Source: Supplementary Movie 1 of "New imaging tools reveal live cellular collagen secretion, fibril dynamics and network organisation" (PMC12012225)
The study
The authors built a fluorescent type I collagen chain, mNG-Col1α2, in which the bright green protein mNeonGreen replaces the N-propeptide of Col1α2. They express it in cultured human cells and use several kinds of light microscopy to follow collagen inside cells, at the plasma membrane and outside cells.

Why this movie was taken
It is part of the basic description of the fusion protein inside cells. It shows a human HT1080 fibrosarcoma cell, a line that makes no type I collagen of its own, transiently transfected with mNG-Col1α2 and imaged alive about 24 h later at 37 ºC. No drug treatment is mentioned. Green is mNG-Col1α2; no other structure is labelled. Single panel, Zeiss 880 Airyscan confocal with a 63x oil lens. Images were taken every 206 ms for 160 frames, about 33 s in all; no clock is printed. Scale bar 10 µm.

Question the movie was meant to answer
Where in the cell is the tagged collagen found, and how does its distribution behave over time?

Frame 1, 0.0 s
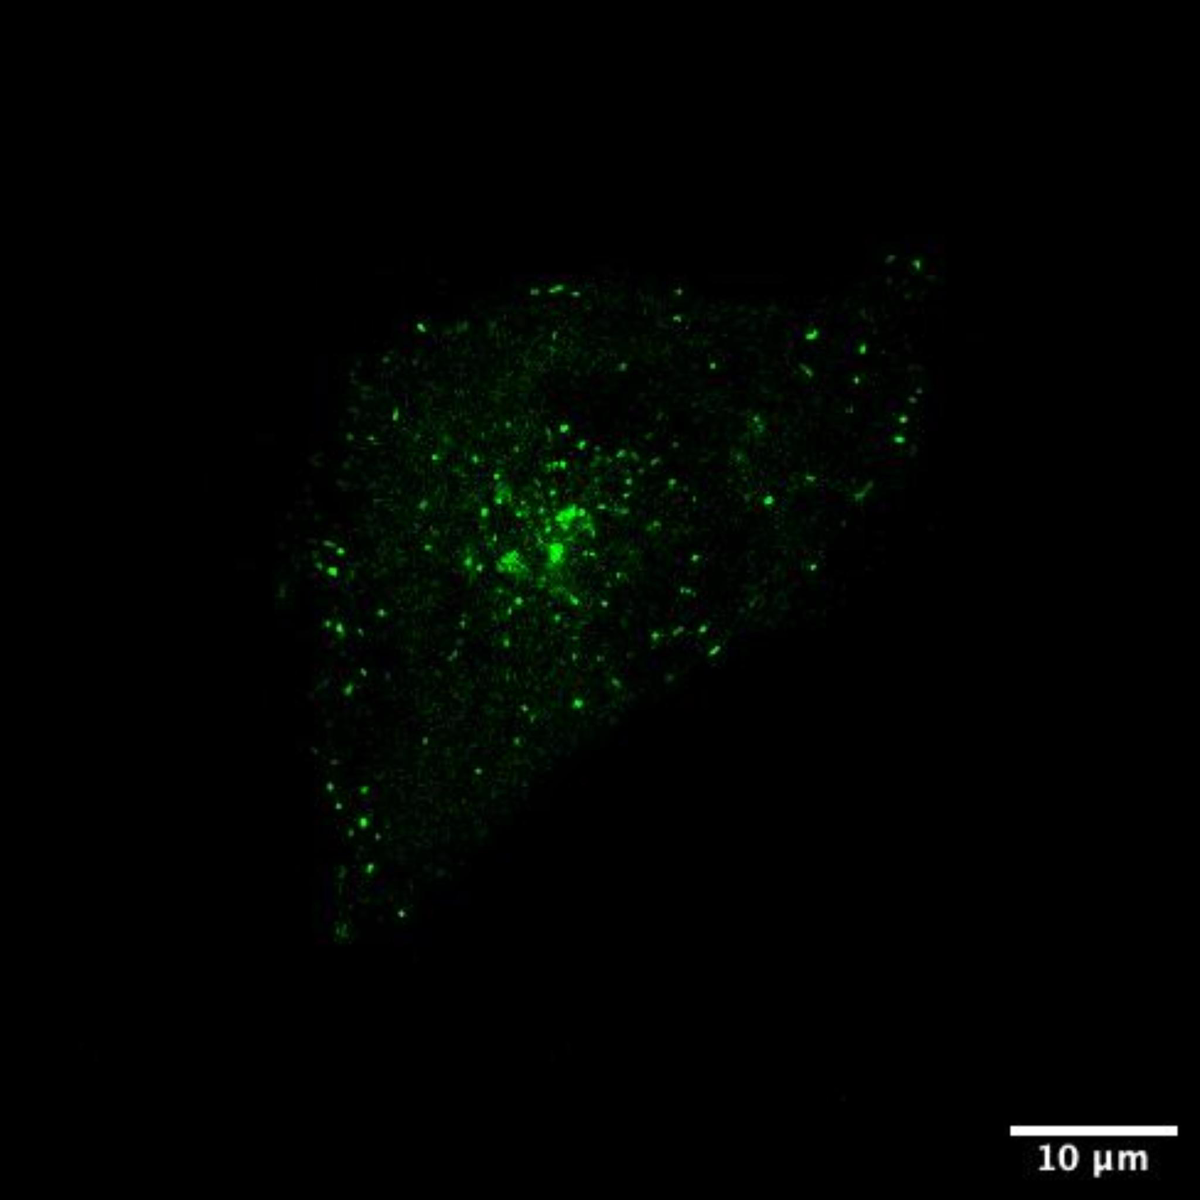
This HT1080 cell is handling a secretory cargo it does not normally make: an α2(I) procollagen chain carrying mNeonGreen in place of its N-propeptide. In collagen-producing cells, procollagen chains enter the ER, fold into trimers, usually two α1 with one α2, pass through the Golgi and leave in carriers that microtubule motors move toward the plasma membrane. Misfolded chains can be diverted to lysosomes. Since this line makes no type I collagen, the tagged chain probably lacks its α1 partners, so its folding and fate may not be fully normal. The fast imaging, about five frames per second, tests which pools of mNG-Col1α2 move and which stay put.

At the start, the cell holds mNG-Col1α2 in three pools. Irregular bodies 1–2 µm across cluster in the cell's central region, probably at the Golgi, though late endosomes or lysosomes could gather there too. Discrete puncta, roughly half a micrometre across, crowd around this cluster and also lie along the cell margins and in its pointed extensions, as expected of transport carriers or endolysosomes. A faint, grainy signal fills much of the cell body, possibly thinly loaded ER. A single frame cannot show whether the puncta are travelling outward, returning or stationary.

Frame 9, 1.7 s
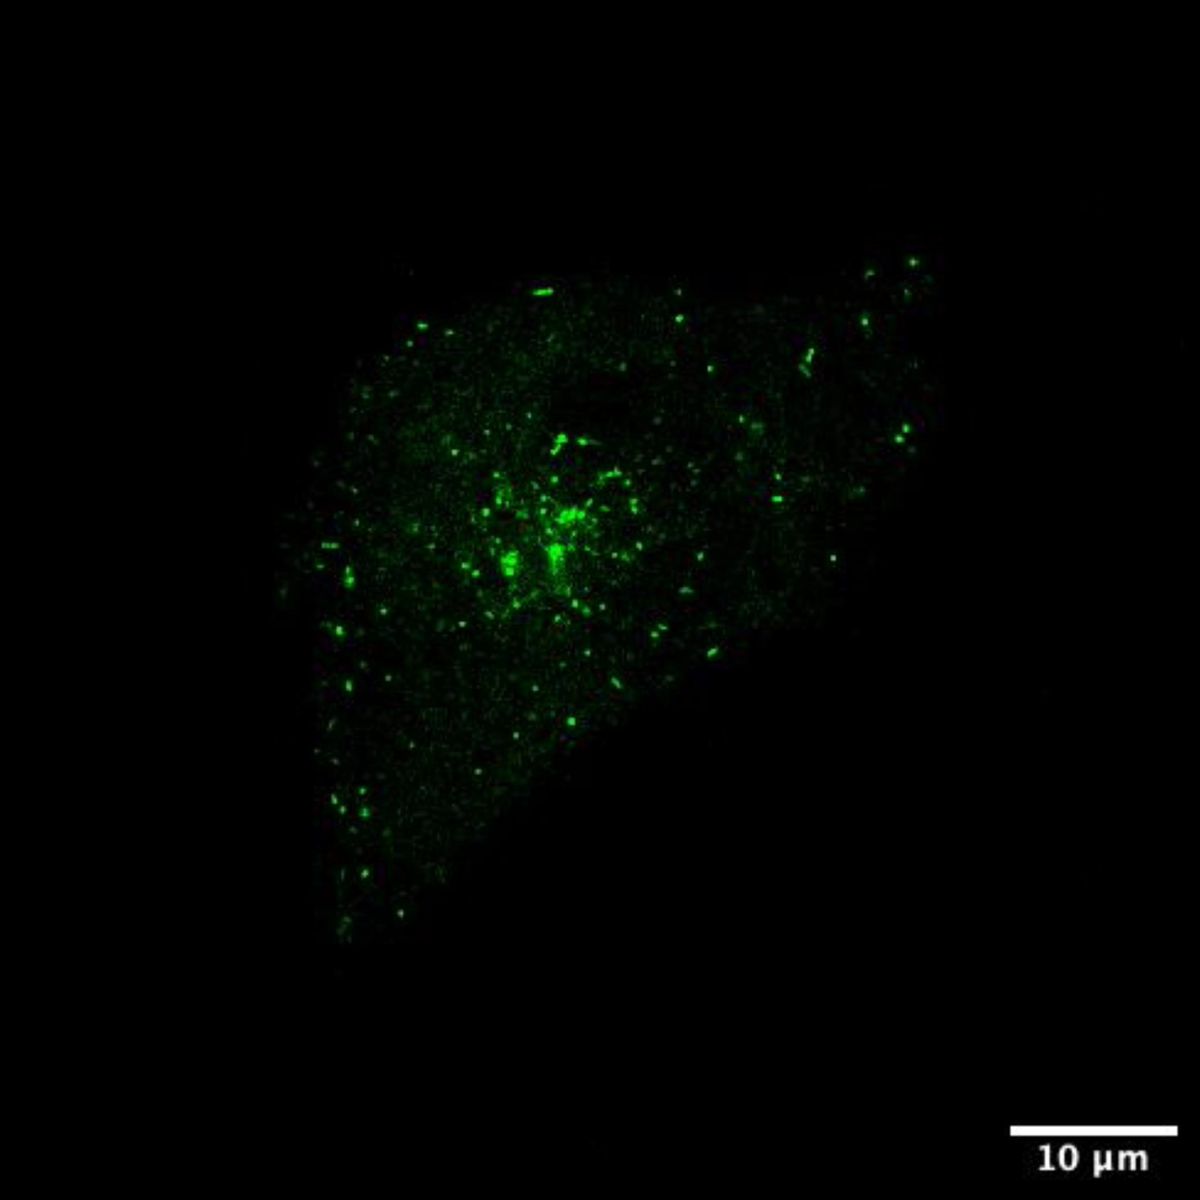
The cell is moving part of its punctate mNG-Col1α2 while the larger central bodies hold their place. One bright punctum between the central cluster and the concave cell edge travels outward by about 1 µm in 1.7 s, advancing in the same direction from frame to frame. Its mean speed, roughly 0.6–0.7 µm/s, fits motor transport along microtubules, typically kinesin-driven when outward, and is hard to explain by diffusion of an object this size. Another punctum, in the lobe farthest from the cluster, leaves the upper margin and moves about as far inward, ending beside a neighbour; whether they touch or fuse is unresolved. Traffic therefore runs both ways, so the puncta are probably not all outbound secretory carriers; some could be endolysosomes.

Several puncta along the margins barely move, perhaps tethered or paused. The central bodies change outline slightly while surrounding puncta rearrange, as expected of a Golgi or endolysosomal hub, but no clear budding or secretion is visible.

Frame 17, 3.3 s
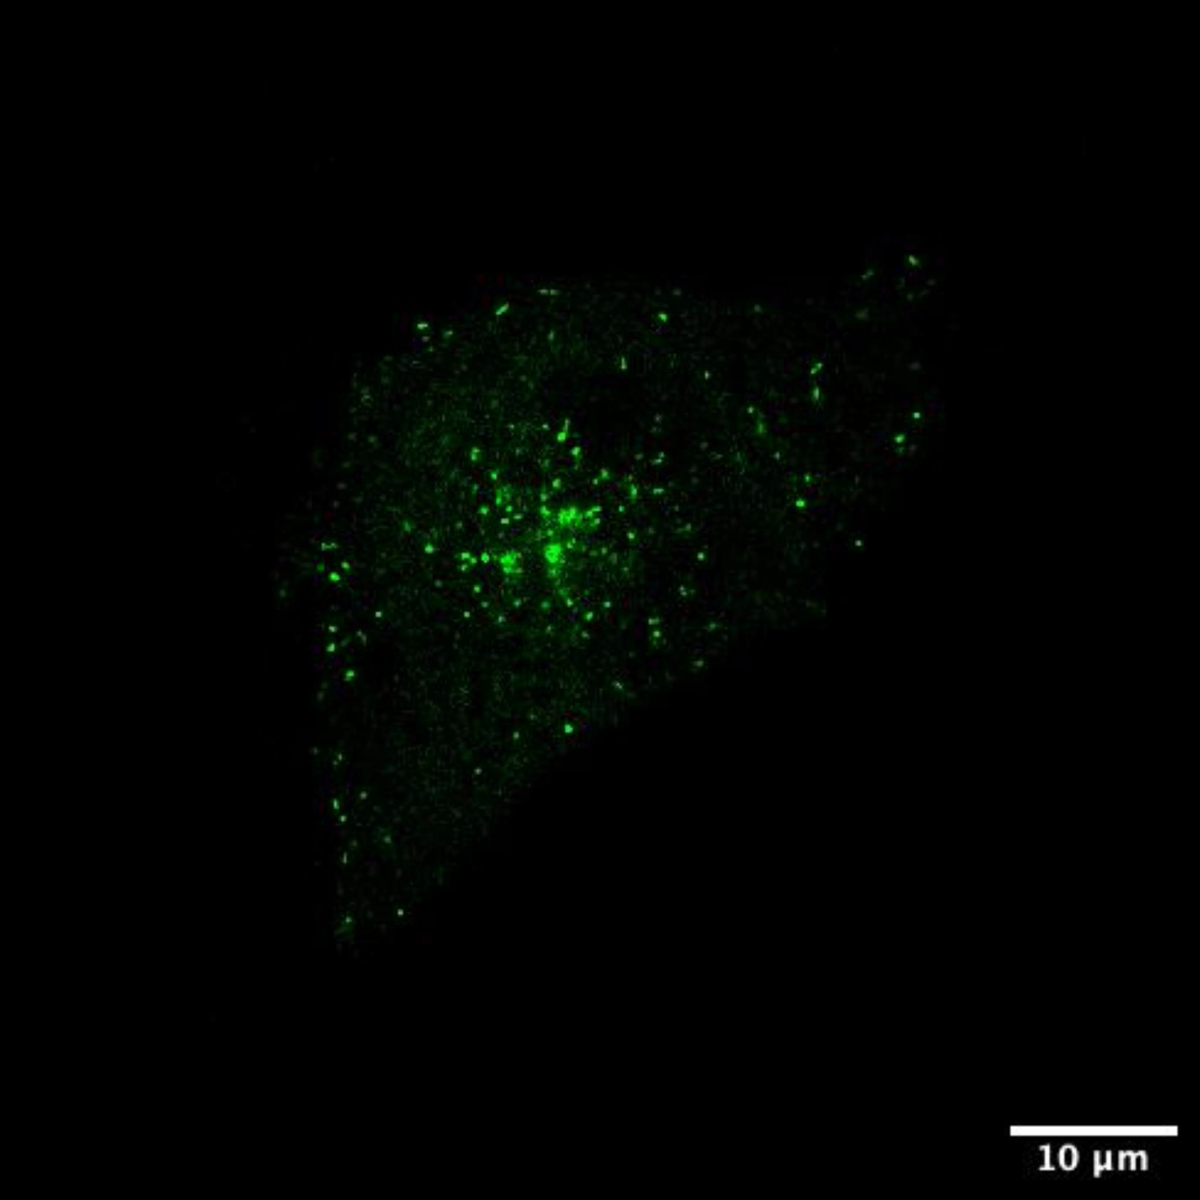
The cell is sending mNG-Col1α2 along directed tracks in its periphery while the central bodies stay in place. Two puncta in the far lobe advance steadily outward, covering about 1.4 and 1.8 µm (0.8–1.1 µm/s), one nearing the concave margin. This strengthens the case for microtubule motors, probably kinesins.

At the upper margin, an elongated structure resolves into a fainter part that remains and a brighter part that leaves after about 2.5 s, running along the edge at 2–3 µm/s. This could be fission of a tubular carrier or the departure of one of two overlapping vesicles; the late start suggests motor engagement after a pause.

The neighbouring puncta in the far lobe, unresolved earlier, draw together into one elongated signal and then separate, so they show no lasting fusion; they may have touched briefly or passed on nearby tracks. Puncta beside the central bodies rearrange, but their origin remains unclear, since some may enter from another focal plane.

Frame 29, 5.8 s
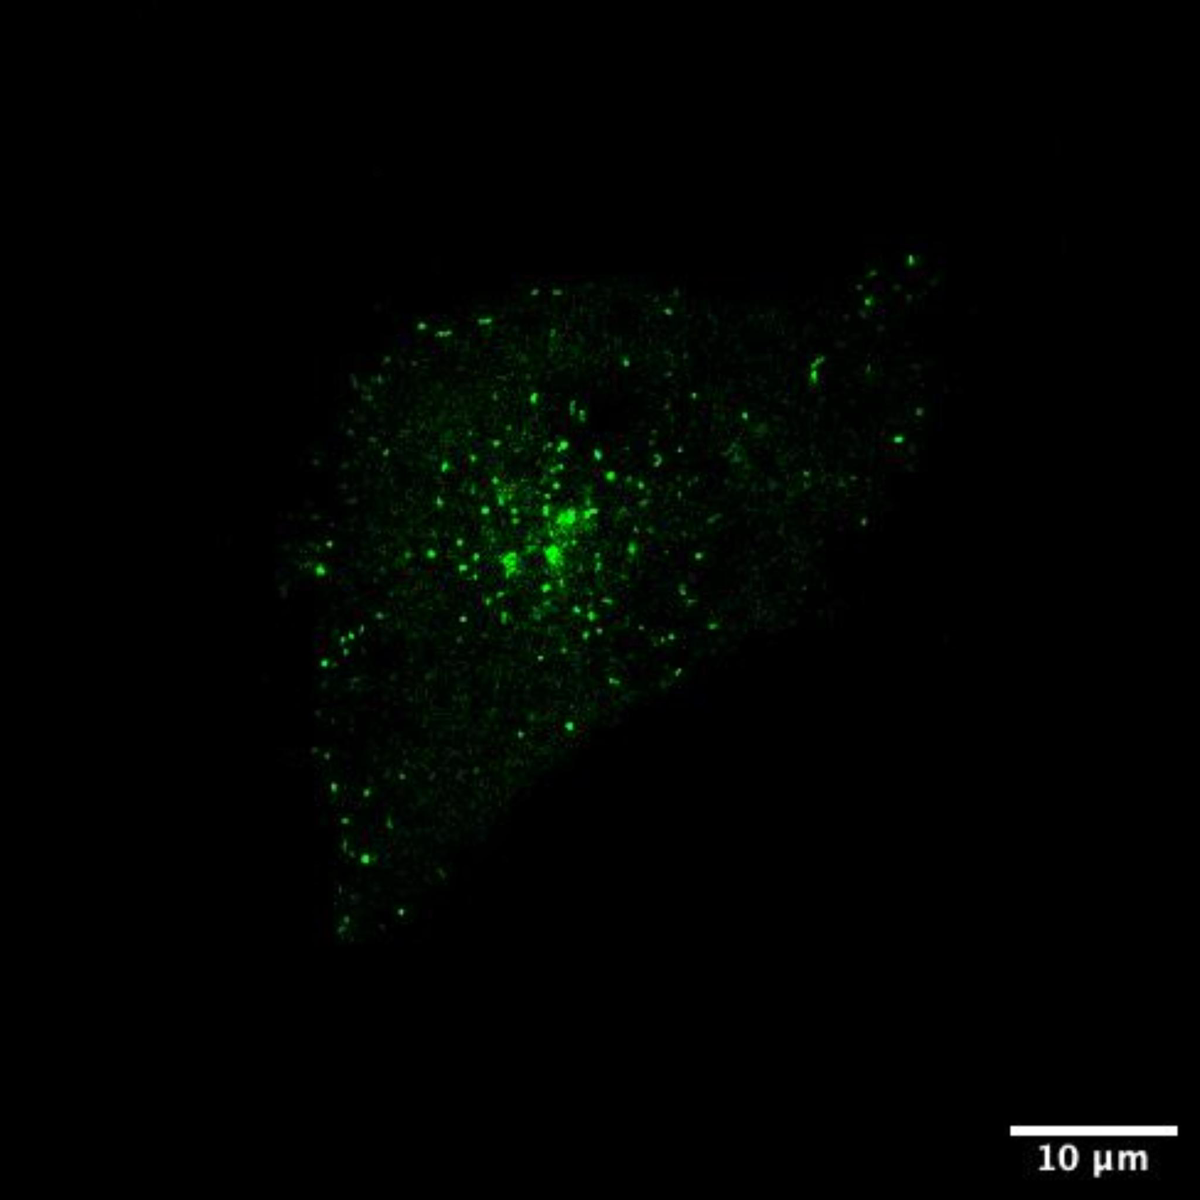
The cell is now sending more mNG-Col1α2 outward than inward: among puncta moving along the radius, more than two run away from the central cluster for each one heading toward it. Toward the upper margin and the far lobe these runs follow roughly parallel, radiating paths, as expected of microtubules arranged around the cluster. Above it, a bright punctum covers about 1.9 µm outward at 0.8 µm/s, and two fainter carriers set out side by side. The three large bodies hold their places amid this traffic.

Runs alternate with pauses. Toward the narrow lower extension, one punctum travels about 1.8 µm outward (roughly 0.7 µm/s); it brightens, likely by coming into focus rather than gaining collagen. At the upper margin, another slides about 1.3 µm along the edge in the first second or so, then nearly stops, perhaps through motor release or cortical tethering. Near the concave edge, one punctum stays put while another runs about 2.6 µm toward the far lobe, so vesicles at the periphery differ in motor engagement, and reaching it does not mean prompt secretion.

The far-lobe pair comes together again into one elongated signal. This favours a shared track or tether but does not establish fusion.

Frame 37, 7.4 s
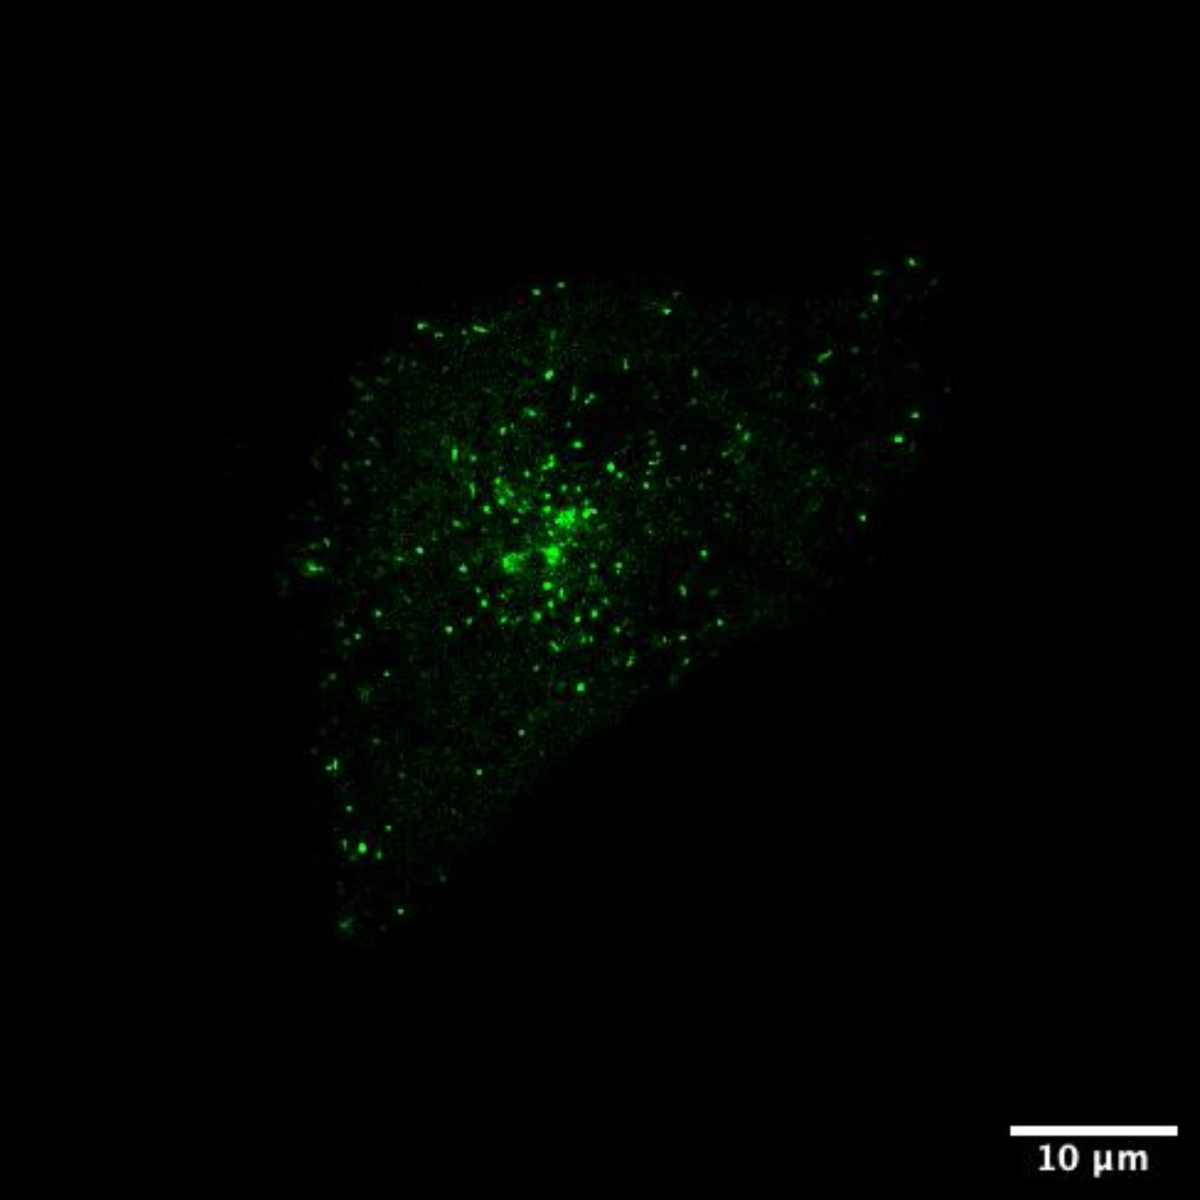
The cell runs mNG-Col1α2 puncta both away from and back toward its centre, so this peripheral traffic is not a one-way secretory stream. A bright punctum beside the concave edge, nearly still before, heads back toward the central cluster, covering about 2.4 µm. It starts slowly, runs at roughly 2 µm/s for about half a second, then slows. A neighbour about 3 µm away stays put, ruling out whole-cell drift. This burst fits microtubule transport, probably by dynein if microtubule minus ends lie centrally, and could represent endolysosomal traffic or a carrier reversing.

Above the cluster, another punctum moves steadily about 1.6 µm toward the upper margin at roughly 1 µm/s, probably driven by kinesin. The far-lobe pair separates again, by about 1.5 µm, which weakens stable fusion and favours repeated contact or a shared track. The three central bodies keep their positions with only slight outline changes, and no clear budding or secretion is resolved.

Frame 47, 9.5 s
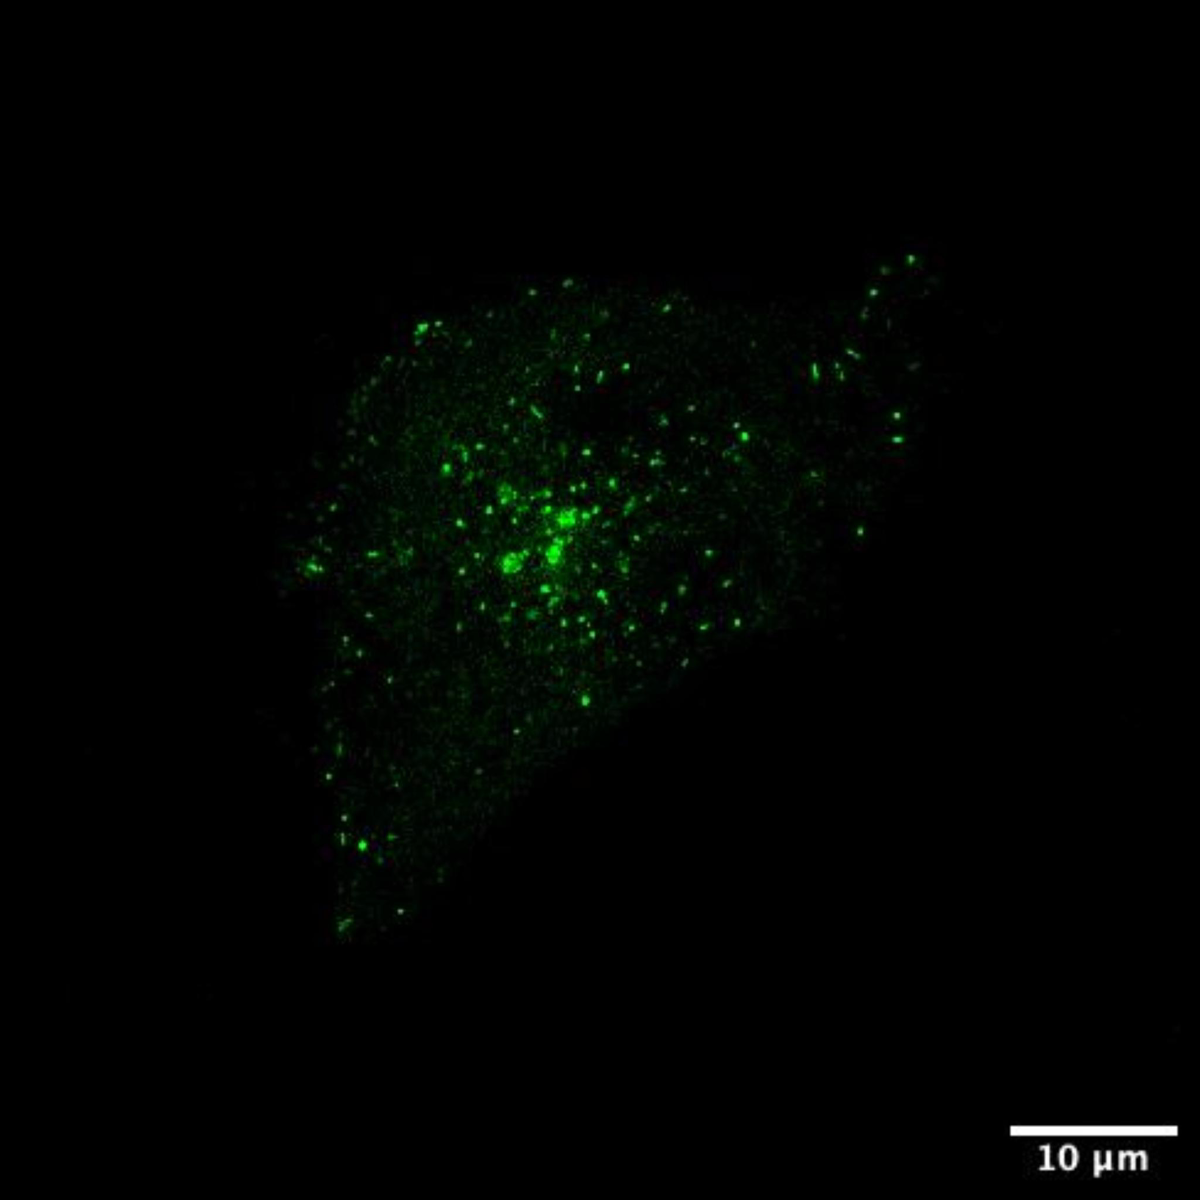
The cell keeps streaming mNG-Col1α2 outward, with about three outward runs for each inward one. Above the cluster, the two side-by-side carriers advance together by about 1.5 µm at 0.7 µm/s, and a third follows the same path closely. Several carriers sharing one route and pace suits transport along a common microtubule or bundle, probably by kinesin.

Along the margins vesicles converge and part without clear lasting fusion. At the upper margin, signal strung along 3–4 µm of the edge gathers beside a nearly stationary punctum within about 1.5 s. By 9.5 s, separate puncta are again discernible there, so docking or crowding on a shared microtubule fits at least as well as fusion. In the far lobe, one member of the repeatedly touching pair moves about 1.7 µm toward the tip, leaving the two roughly 2.5 µm apart, which further weakens stable fusion or a short fixed tether.

Between the central cluster and the concave edge, a bright punctum creeps outward by nearly 1 µm, while bright puncta in the lower extension stay almost fixed, so motor engagement probably differs between vesicles. The central bodies remain anchored, with no resolved budding or secretion.

